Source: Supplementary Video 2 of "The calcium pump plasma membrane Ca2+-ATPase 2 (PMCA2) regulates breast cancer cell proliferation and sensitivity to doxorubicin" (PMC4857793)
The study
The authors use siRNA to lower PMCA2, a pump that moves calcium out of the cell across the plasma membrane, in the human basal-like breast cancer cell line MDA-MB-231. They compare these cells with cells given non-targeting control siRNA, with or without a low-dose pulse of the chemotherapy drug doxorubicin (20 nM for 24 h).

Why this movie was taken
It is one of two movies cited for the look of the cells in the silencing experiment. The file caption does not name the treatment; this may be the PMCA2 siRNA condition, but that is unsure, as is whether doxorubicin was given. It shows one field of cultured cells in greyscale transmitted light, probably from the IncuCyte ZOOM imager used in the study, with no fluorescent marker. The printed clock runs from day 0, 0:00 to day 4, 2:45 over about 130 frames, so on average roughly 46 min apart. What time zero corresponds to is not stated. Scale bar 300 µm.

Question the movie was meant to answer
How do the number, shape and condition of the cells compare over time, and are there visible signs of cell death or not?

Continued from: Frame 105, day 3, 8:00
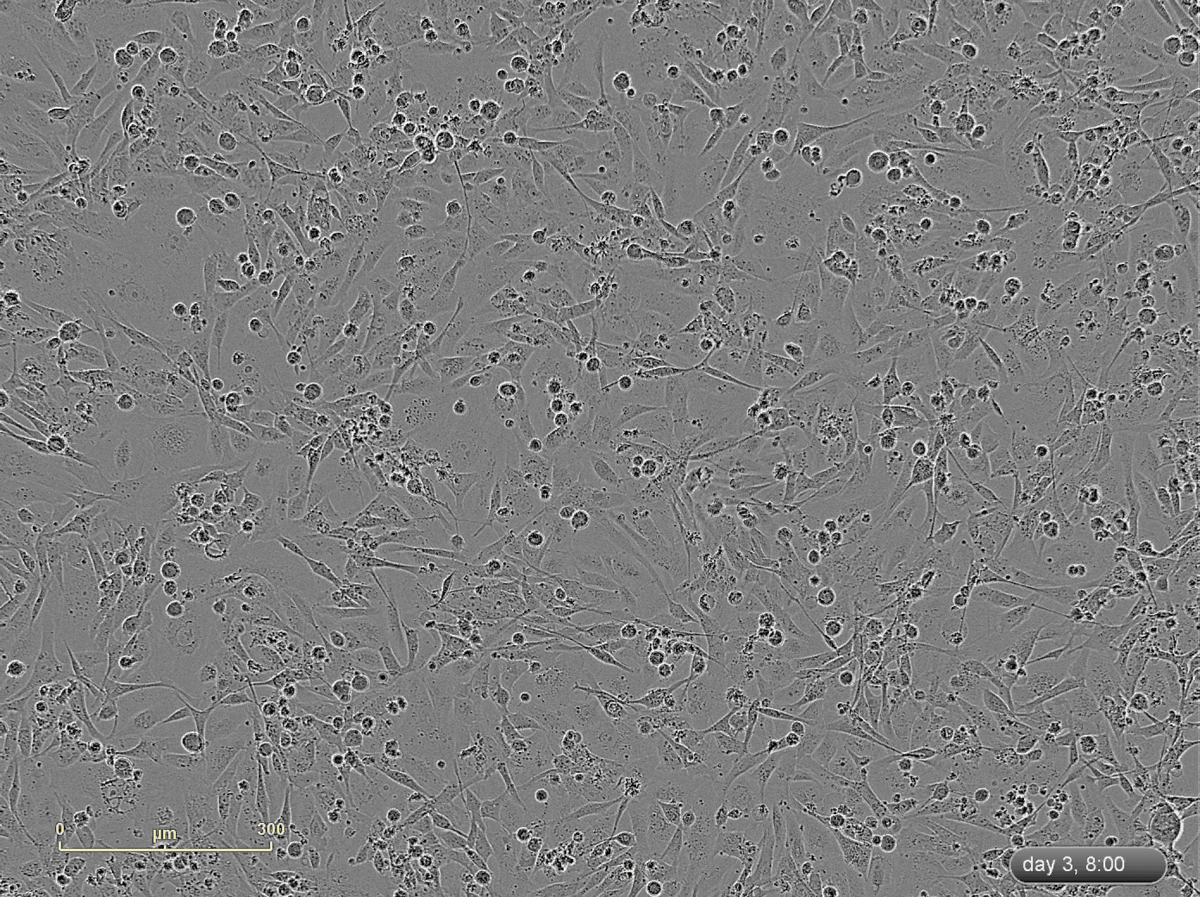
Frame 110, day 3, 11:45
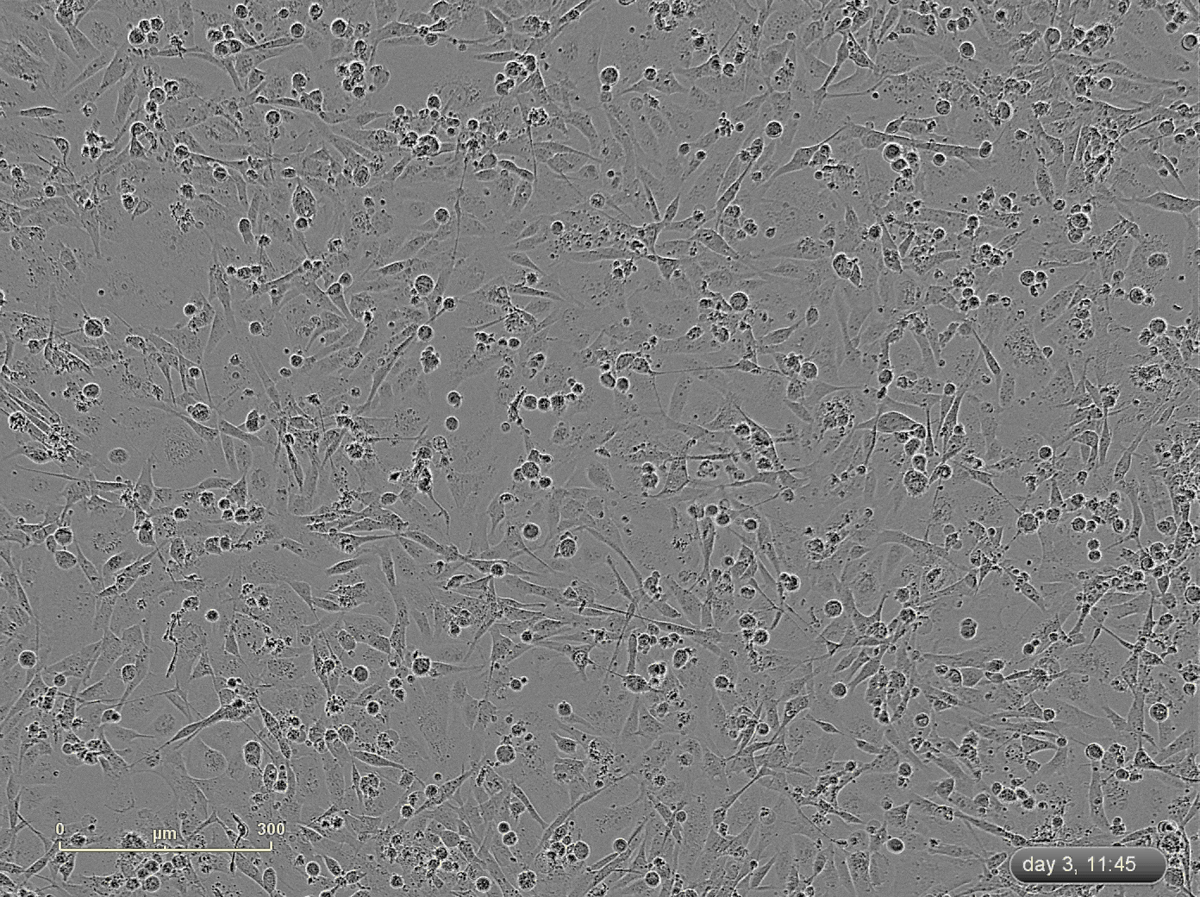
Round MDA-MB-231 cells are still struggling to turn rounding into productive division. Toward the lower right, a round cell apparently stays single from 8:45 to 10:15, becomes a touching pair at 11:00, then looks like one body with a faint cross-line at 11:45. This fits a late attempt at cytokinesis whose furrow is regressing, which would leave a binucleate, polyploid cell. Daughters pressed together or partly stacked could look the same, and no nuclear marker can decide.

Nearby, what is probably the tight pair noted at 7:15 remains small and round, so it has gone more than four hours without respreading. That weakens the case for a healthy division. A larger cell toward the right rounds by 8:45 and is coarsely knobbly by 11:45 without dispersing, so it could be blebbing in prolonged mitosis or beginning to die.

Beaded remnants persist, while most spindle cells and some giant, granular flat cells stay attached. Coverage shows no clear change.

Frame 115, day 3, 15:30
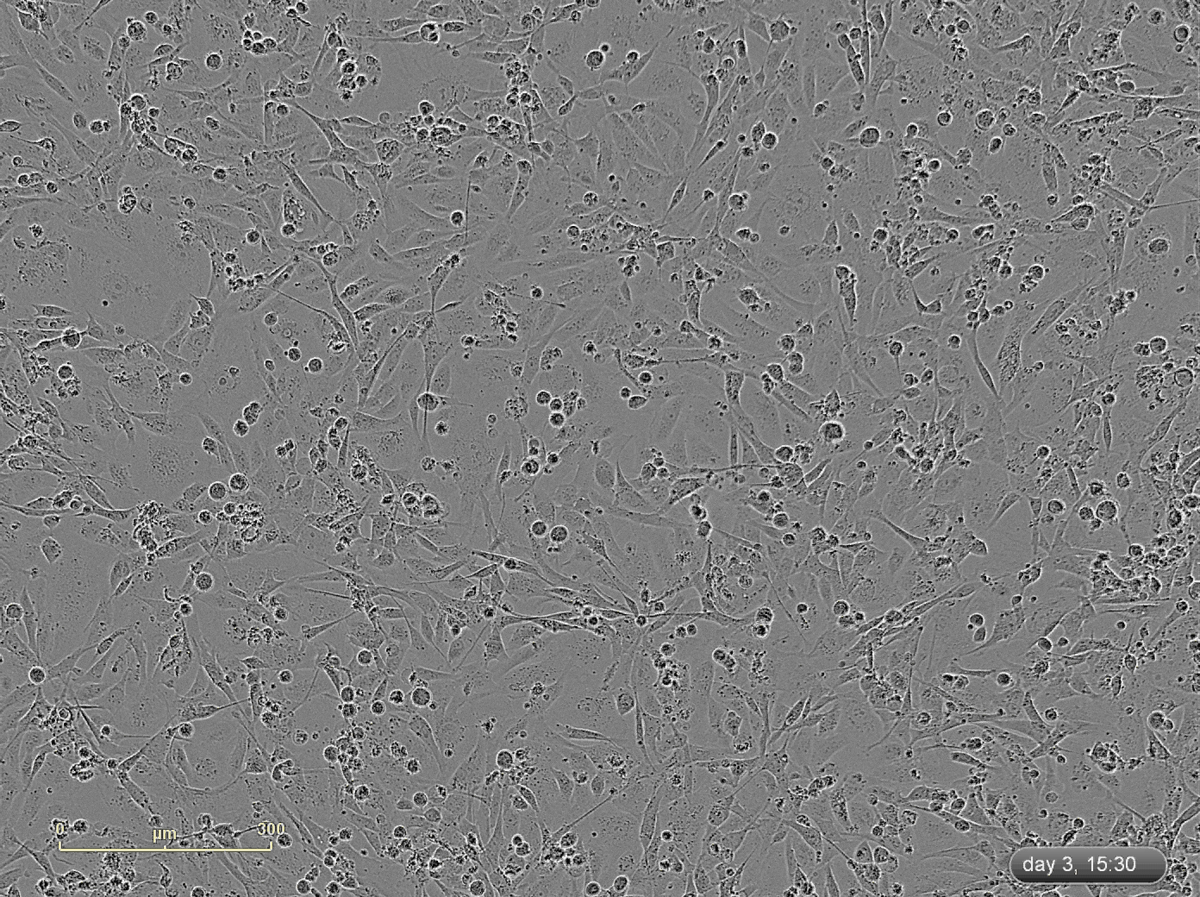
Rounded MDA-MB-231 cells are still reaching different ends, with no culture-wide shift. Toward the lower right, the cell with the faint cross-line looks single again at 12:30, but two or three small, close bodies replace it by 13:15 and persist at 14:00. Its furrow may have relaxed and then recut, so the last note's regression was not the end point. More than two bodies would suit a multipolar division, though apoptotic splitting also fits. At 15:30 small round bodies and a spread cell share that spot, so respreading of a daughter is possible but unproven.

The large, knobbly cell toward the right stays lobed through about 14:00, then gives way to scattered granular clumps by 15:30, which favours death over recovery from prolonged mitosis. Nearby, a very large smooth sphere appears by 14:45, where only flatter, granular cells lay before, and stays round. It is probably a polyploid cell entering mitosis or detaching under stress.

Most spindle and giant flat cells remain attached, and coverage shows no clear change.

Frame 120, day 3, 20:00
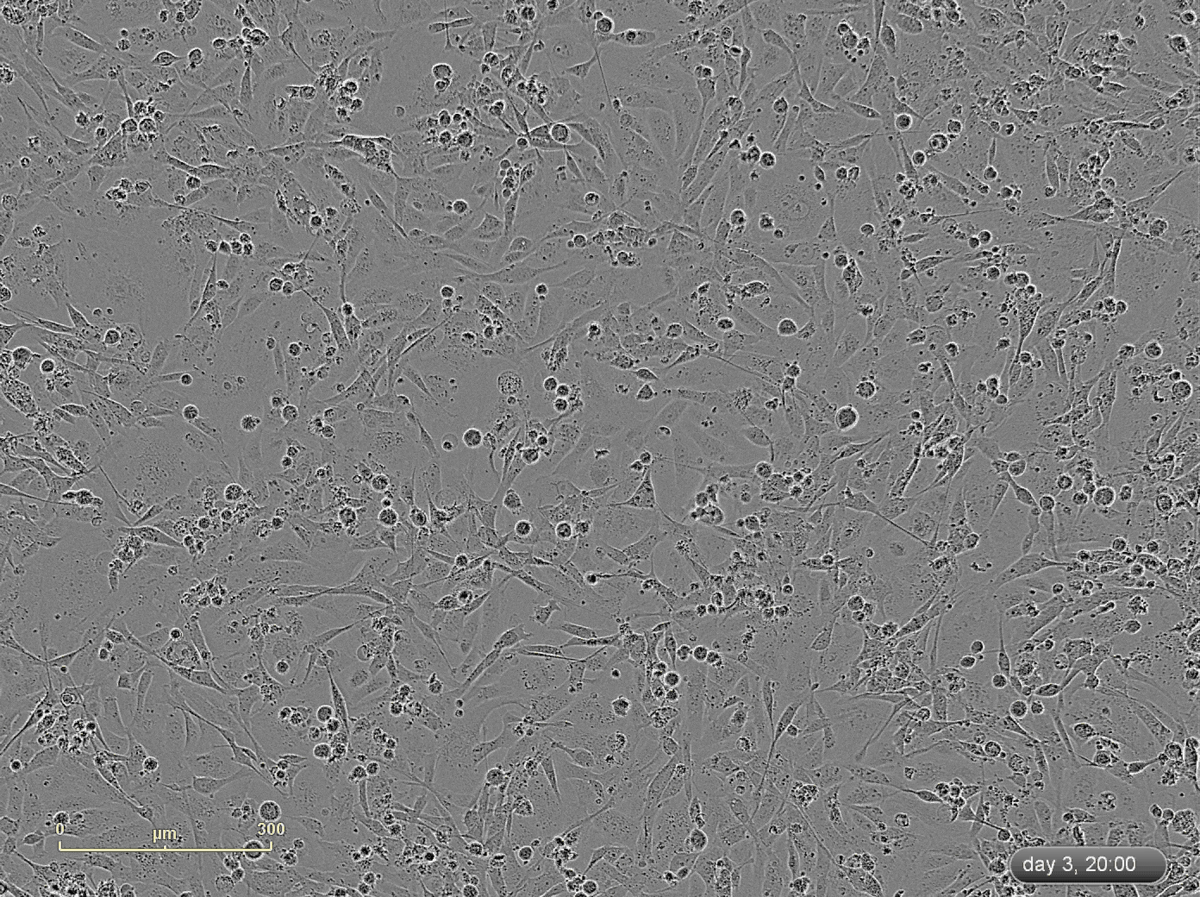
Some MDA-MB-231 cells are held in a rounded state far longer than a normal mitosis, while nearby spread cells give way to granular remnants. Toward the lower right, the very large sphere first noted at 14:45 stays round and single through 20:00, over five hours. A second large round cell, nearer the centre, turns briefly oval more than once but re-rounds each time, with no furrow or flattening. Sustained cortical tension without cytokinesis suits a prolonged mitotic arrest in polyploid cells, possibly with the spindle checkpoint unsatisfied, though detachment under stress could look the same.

Below them, an area of mostly elongated cells at 15:30 becomes steadily more granular and beaded by 20:00, probably through local apoptosis plus gathered fragments. A small pair nearby is distinct from about 18:30 and still has not respread, so division is unproven.

Other giant flat cells, including one above centre to the right, remain attached. Many spindle cells persist too, so death continues without general detachment.

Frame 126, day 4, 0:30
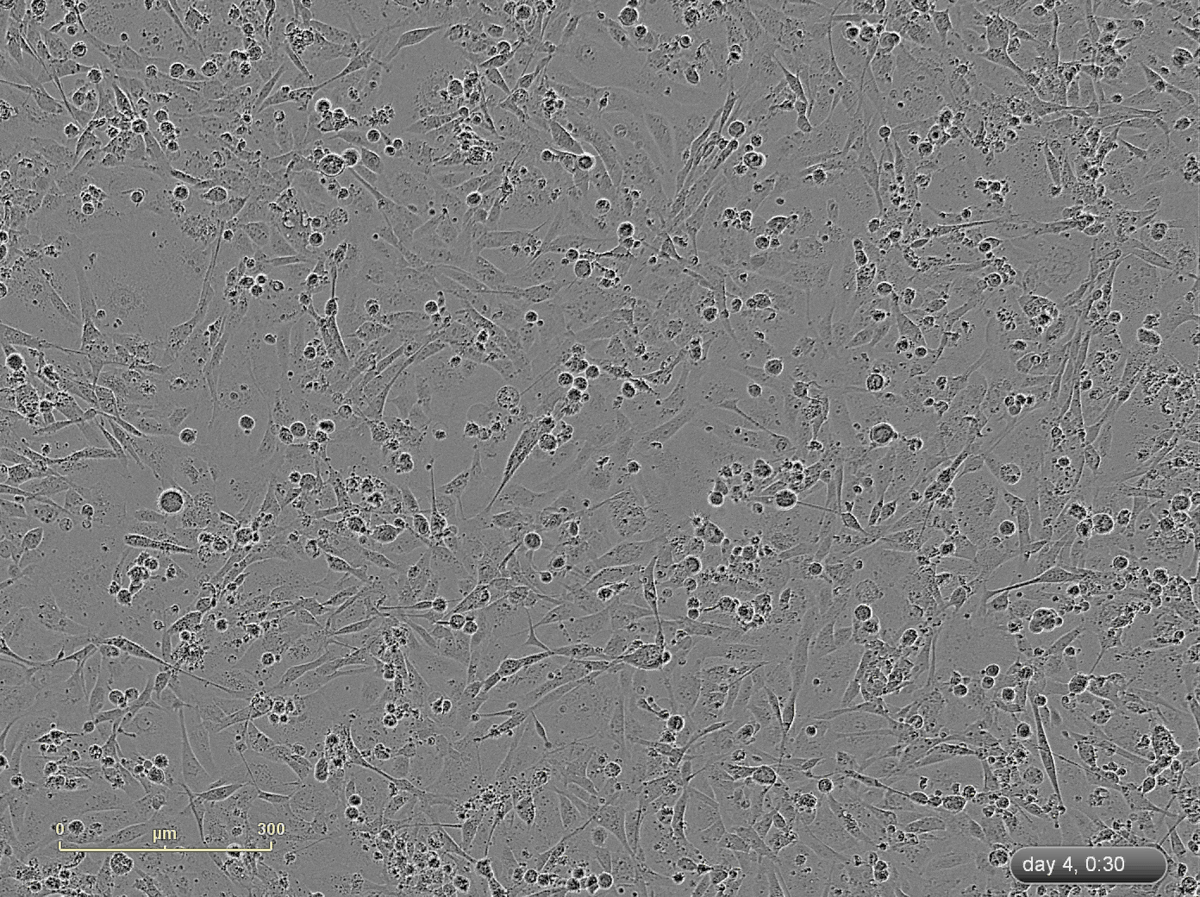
Very large MDA-MB-231 cells keep entering a rounded state and leaving it abnormally. Toward the lower right, a giant sphere appears by 21:30 where spread, granular cells lay 45 minutes earlier. It stays single through 23:45, then gives way to a tight cluster of a few rounded bodies at 0:30. A polyploid cell with extra centrosomes could cut into several daughters this way after a mitosis delayed by more than two hours. Apoptotic blebbing could look the same, and only respreading would favour division.

Right of centre, a long-rounded sphere stays smooth until 23:45 but has a knobbly outline by 0:30, so its cortex is probably starting to bleb after hours of failed division. A third giant cell rounds up at the left by 23:00 and has not divided, so this behaviour is not confined to the right side.

The granular patch at the lower right persists. Another giant flat cell at the upper left and most spindle cells remain attached, with no clear change in coverage.

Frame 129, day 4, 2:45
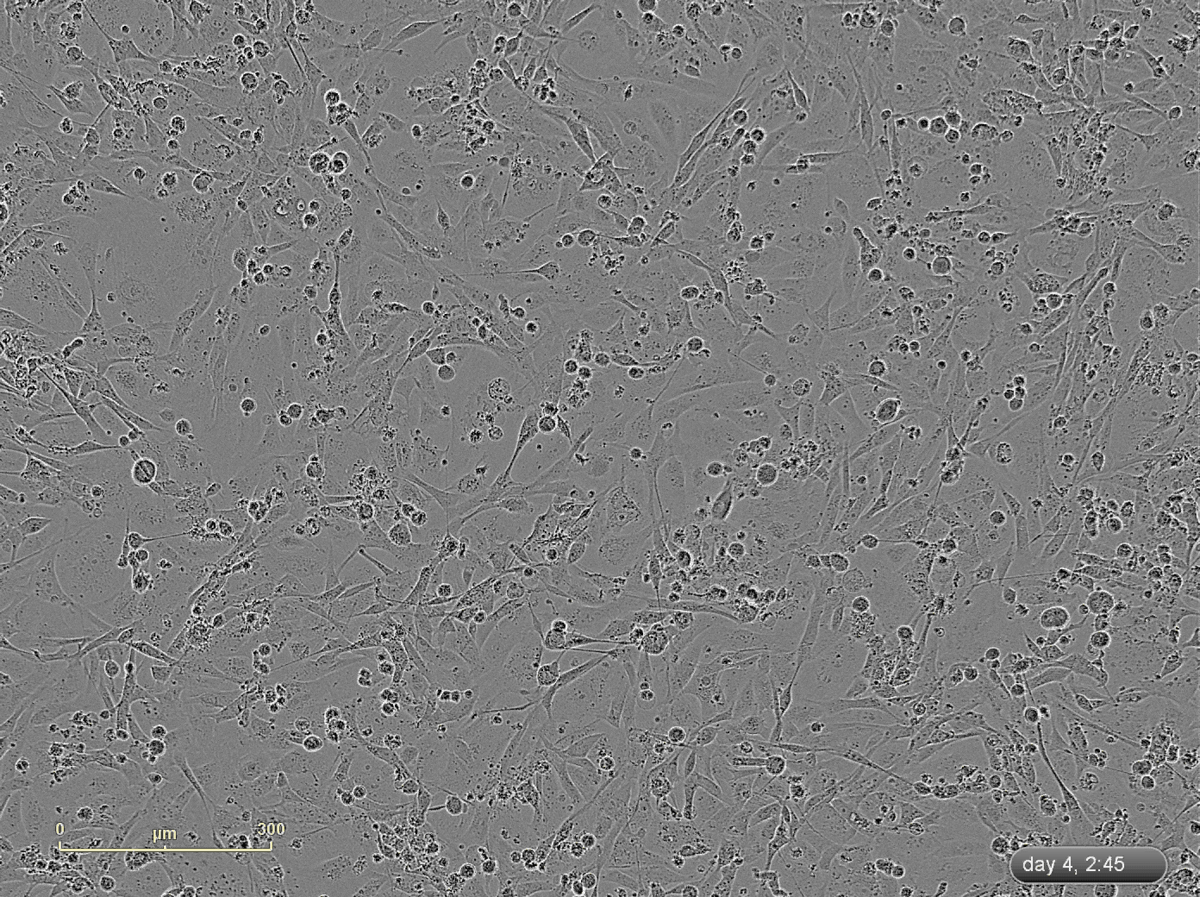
A giant MDA-MB-231 cell at the lower right appears to have failed cytokinesis. The tight cluster at 0:30 becomes two broad lobes at 1:15, then one sphere at 2:00 that is still single, slightly oval, at 2:45. Apoptotic fragments rarely merge again, so this weakens the last note's blebbing alternative and suggests that several furrows began and regressed. The cell would then be left multinucleate, though tightly stacked daughters remain possible.

Beside it, another large, granular cell is still irregular at 2:00 and has rounded up by 2:45. The giant cell at the left has stayed round and undivided for nearly four hours. The long-rounded cell right of centre becomes oval without breaking up after about twelve hours in that state, so its knobbly outline at 0:30 was not a step to rapid death.

As the movie ends, granular remnants are widespread and clean round cells are clearly fewer than at the middle of the movie, as if fewer cells are entering mitosis or more of them have broken up. Many spindle and giant flat cells remain attached. Mitotic failure and piecemeal death probably both limit growth, but neither can be attributed to PMCA2 loss or doxorubicin from this field.

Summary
MDA-MB-231 cells grow by crawling, dividing and spreading over open substrate; calcium extrusion by pumps such as PMCA2 helps keep their signalling in a range compatible with survival, but no calcium was imaged. At day 0 the culture was attached and subconfluent, mostly spindles and polygons. It filled in from roughly 60% to 85% coverage by day 2, 1:15, probably by division plus spreading, then changed little. Clean round cells stayed near 45 through day 1, 2:00, doubled by day 1, 14:00, held near 100 from day 1, 20:45 to day 2, 15:30, and fell to about 60 by the end. Lobed, beaded remnants accumulated slowly as cells broke up asynchronously, as apoptosis would predict. From day 2, very large cells rounded for hours, became lobed and sometimes round again, or respread without leaving separate daughters, suggesting failed mitosis. At day 4, 2:45 many spindle and giant flat cells were still attached. Crowding, depleted medium, transfection stress, silencing or drug could each contribute.

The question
The movie answers partly. It shows growth followed by a plateau in coverage, retained spindle shapes, a rise and later fall in rounded cells, and some very large ones. Signs of death are visible: beaded clusters are widespread at day 3, 8:00 and day 4, 2:45, and one round cell gave way to beads between day 3, 3:30 and 4:15. There is no general detachment or synchronised collapse. The paper's Supplementary Video 1, whose treatment is not named here either, starts denser, fills almost completely, and shows the same rise and fall of round cells, similar remnants and some very large cells. These features are therefore not peculiar to this field, and the difference in starting density prevents reading its lower final coverage as a treatment effect. Total cells were not counted and no death marker was used, so neither the death rate nor any effect of PMCA2 silencing or doxorubicin can be established.

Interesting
First, some giant round cells seem to cleave and then become one again. At the lower right, a sphere seen from day 3, 21:30 to 23:45 was a cluster of lobes at day 4, 0:30, two lobes at 1:15 and one sphere at 2:00. Similar sequences occurred at the right on day 2, 10:15 to 11:45, and probably at the lower right on day 2, 13:15 to 14:45, where a cell then flattened. Furrows may have regressed, leaving multinucleate cells. In other work, doxorubicin-treated MDA-MB-231 cells become polyploid by mitotic slippage (PMC9960874), but whether drug was given here is unknown. Confidence is moderate, since stacked daughters or regrouping neighbours could look alike. Histone and membrane reporters imaged every few minutes would decide.

Second, giant flat cells had mixed fates. One at the lower left stayed attached and undivided for over a day, while one below centre vanished between day 1, 9:30 and 10:15 as a lobed mass appeared at its margin, so size alone did not ensure survival. They may be polyploid or senescent-like; DNA content, EdU, p21 and senescence staining, plus lineage tracking against controls, would test this.

Third, breakdown was patchy, including several neighbours at the lower right around day 2, 20:00–22:15. Sisters may share inherited damage, or dying cells may affect neighbours; remnants may simply collect there. Confidence is low. Lineage tracing with caspase and calcium reporters, analysed against randomised positions, would separate these.

